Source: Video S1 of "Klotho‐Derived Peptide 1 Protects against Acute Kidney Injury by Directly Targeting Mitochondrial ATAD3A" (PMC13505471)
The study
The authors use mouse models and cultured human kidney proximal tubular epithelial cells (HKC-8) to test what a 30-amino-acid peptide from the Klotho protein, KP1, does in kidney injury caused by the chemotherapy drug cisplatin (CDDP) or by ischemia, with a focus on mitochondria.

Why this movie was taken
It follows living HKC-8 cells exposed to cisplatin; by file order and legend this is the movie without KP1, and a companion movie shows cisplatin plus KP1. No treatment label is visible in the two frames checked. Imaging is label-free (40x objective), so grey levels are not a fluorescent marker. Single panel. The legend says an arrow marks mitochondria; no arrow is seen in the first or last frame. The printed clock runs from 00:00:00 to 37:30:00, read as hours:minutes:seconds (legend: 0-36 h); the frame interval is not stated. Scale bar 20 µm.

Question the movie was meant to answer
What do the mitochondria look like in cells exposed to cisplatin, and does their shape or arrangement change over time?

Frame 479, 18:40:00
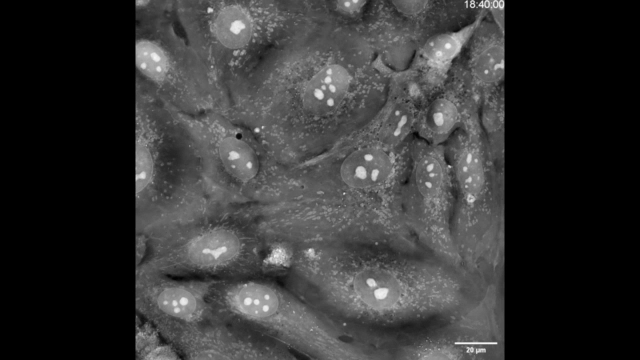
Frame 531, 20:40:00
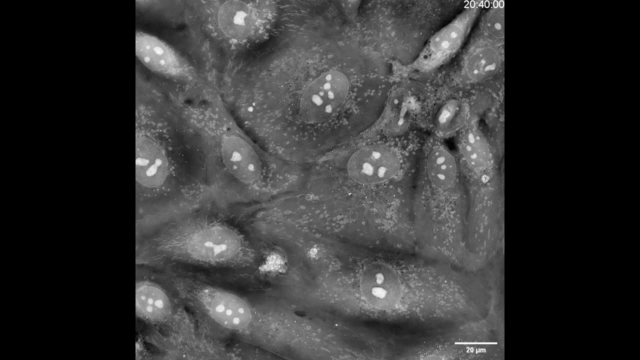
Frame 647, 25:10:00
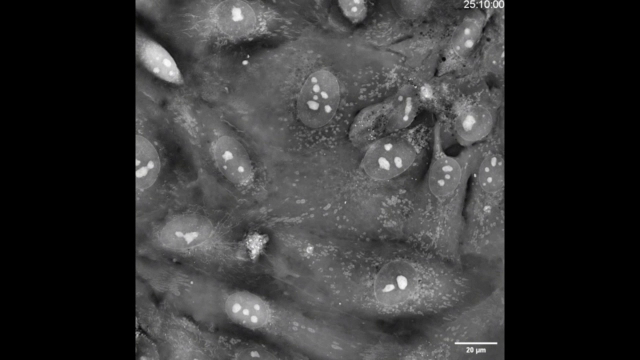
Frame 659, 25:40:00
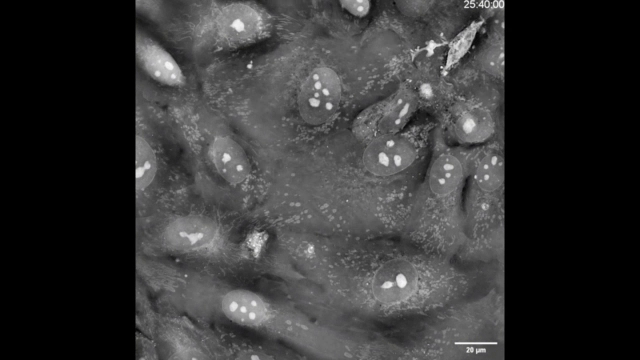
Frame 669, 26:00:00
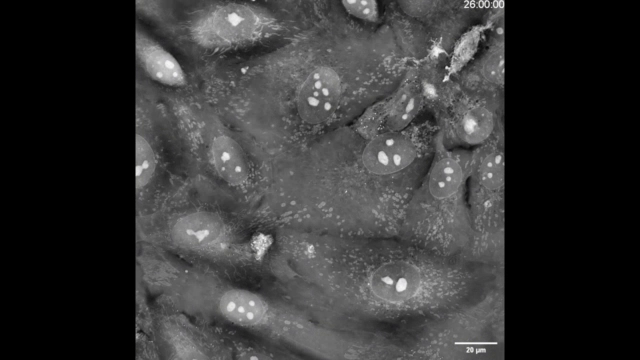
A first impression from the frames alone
One cell goes against the trend: beads and ovals are replaced by long threads. Seen: around 18:10-20:20 many structures below this nucleus are beads, ovals or short chains. From about 23:30 long threads appear, and by 27:50-30:00 they fan out from the nucleus while neighbours keep short rods. Known: some stresses cause mitochondrial hyperfusion, and G1/S or non-dividing cells can elongate their network. Inference: this cell may restore fusion or suppress fission under the same exposure. Focus or thinning could also reveal threads that were already there.

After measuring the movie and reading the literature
One cisplatin-treated cell regains thread-like mitochondria
In a movie of kidney cells given cisplatin without the protective peptide, one of six measured cells changed from swollen, bead-like mitochondria to long threads over about ten hours, a recovery the paper describes only for cells given the peptide.

What is missing comes first. This rests on one cell, in one focal plane, in one movie. Fusion, mechanism and frequency were not tested, and Fig. 9a, the paper's only figure of this experiment, could not be viewed.

Cisplatin breaks the mitochondria of kidney tubule cells into short, swollen pieces. The paper says this occurs until 18 h with or without the peptide KP1, and that KP1 restores elongated, networked mitochondria by 36 h. This movie is, by legend and file order, the one without KP1.

One of six measured cells does what the paper describes for KP1. At 16-19 h beads and short rods surround its nucleus; between 20 and 24 h ovals and the first threads coexist; from about 26 h long threads fan out, and they are still visible at 34-37 h. Median aspect ratio rises from 2.42 to 3.02 and the bead-like fraction halves. A second cell already had threads from about 10 h and later lost elongation. The other four show no clear change over the same period, although one lengthens after 35 h and another does so in a narrower ring only. So the threads are not unique; the change is.

Some measurements are weaker. Object length and width do not separate the two periods. Nucleolar sharpness falls slightly, and aspect ratio drops again as the cell leaves the field. The frame stamped 30:00 repeats the 29:00 image, but separate images on both sides show threads.

Focus or thinning is the main rival. Matching images by grey level around the nucleus, a rough measure of thickness, leaves the rise intact (2.40 to 2.98), and focus hardly relates to shape within either period. The beads also disappear rather than being joined by threads. Only z-stacks could exclude this rival.

In the KP1 movie both cells measured lengthen, one clearly and one weakly. They were chosen by eye, so frequencies cannot be compared. Blots show ATAD3A still low after 36 h of cisplatin without KP1 (Fig. S11), which argues against general recovery and leaves a rare cell possible.

The shape change is probably real. Whether it is recovery, stress-induced hyperfusion as reported for oral cancer cells, reshaping without fusion, or fading of the drug cannot be told. What remains new is small: one cell elongating without KP1. Counting such cells over several fields with and without KP1, using a matrix label and z-stacks, would decide.

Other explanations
1. Focus or thinning reveals threads already present (15%). For: slight fall in sharpness, cell height changes, peripheral threads at 20 h in flat parts. Against: nuclear rim visible in both periods, beads disappear, intermediates seen, grey-matched rise remains. One plane cannot exclude it.
2. Stress-induced hyperfusion instead of recovery (about 30% as the biological meaning; can coexist with the best explanation). For: non-apoptotic cisplatin gives hyperfused networks in oral cancer cells (PMC10638388). Against: a swollen, fragmented phase comes first.
3. Swollen organelles shrink and stretch without fusing (10%). For: aligned ovals as intermediates. Against: very long final threads. Single organelles cannot be followed at 10-min steps.
4. Cisplatin exposure fades or ends. Methods give 24 h of cisplatin (7 ug/mL) after 16-24 h serum starvation; the movie's own dosing is not stated. Threads begin by about 20 h, before 24 h, but loss of active drug or a culture effect is untested.
5. Swapped labels (under 5%): treatment rests on legend and file order; the KP1 movie does show the stronger elongation.
6. Repeated image: real, but does not create the change.

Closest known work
Nearest, opened: PMC13505471 (source): same cells, drug and order of events (fission, then elongated network by 36 h), attributed to KP1. Left as new: one cell doing this in the movie without KP1.
PMC10638388 (opened, passages): non-apoptotic cisplatin produces hyperfused mitochondria in oral cancer cells through SIRT1/DNM1L loss. Same drug and end shape; differs in cell type and in no preceding swollen phase in the passages read.
PMC12848309 (opened, passages): PC3 cells surviving cisplatin are more fragmented 10 days after removal. Opposite direction, later time.
PMC5056443, PMC13336329, PMC10564883, PMC5400560: search abstracts only, not opened (reversible fragmentation within minutes; hyperfusion review; fission in cisplatin tubular injury).

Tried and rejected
Object length and ridge width: did not separate the periods. Unregistered duplicate search missed the repeated image; the registered one found it. Two scripts failed or returned nothing and one stopped at its plot after printing; replaced by a check. Grey matching could not be done for T (no overlap) and had few images for B and L. 'Only cell with threads': rejected. Five literature searches found no direct match.

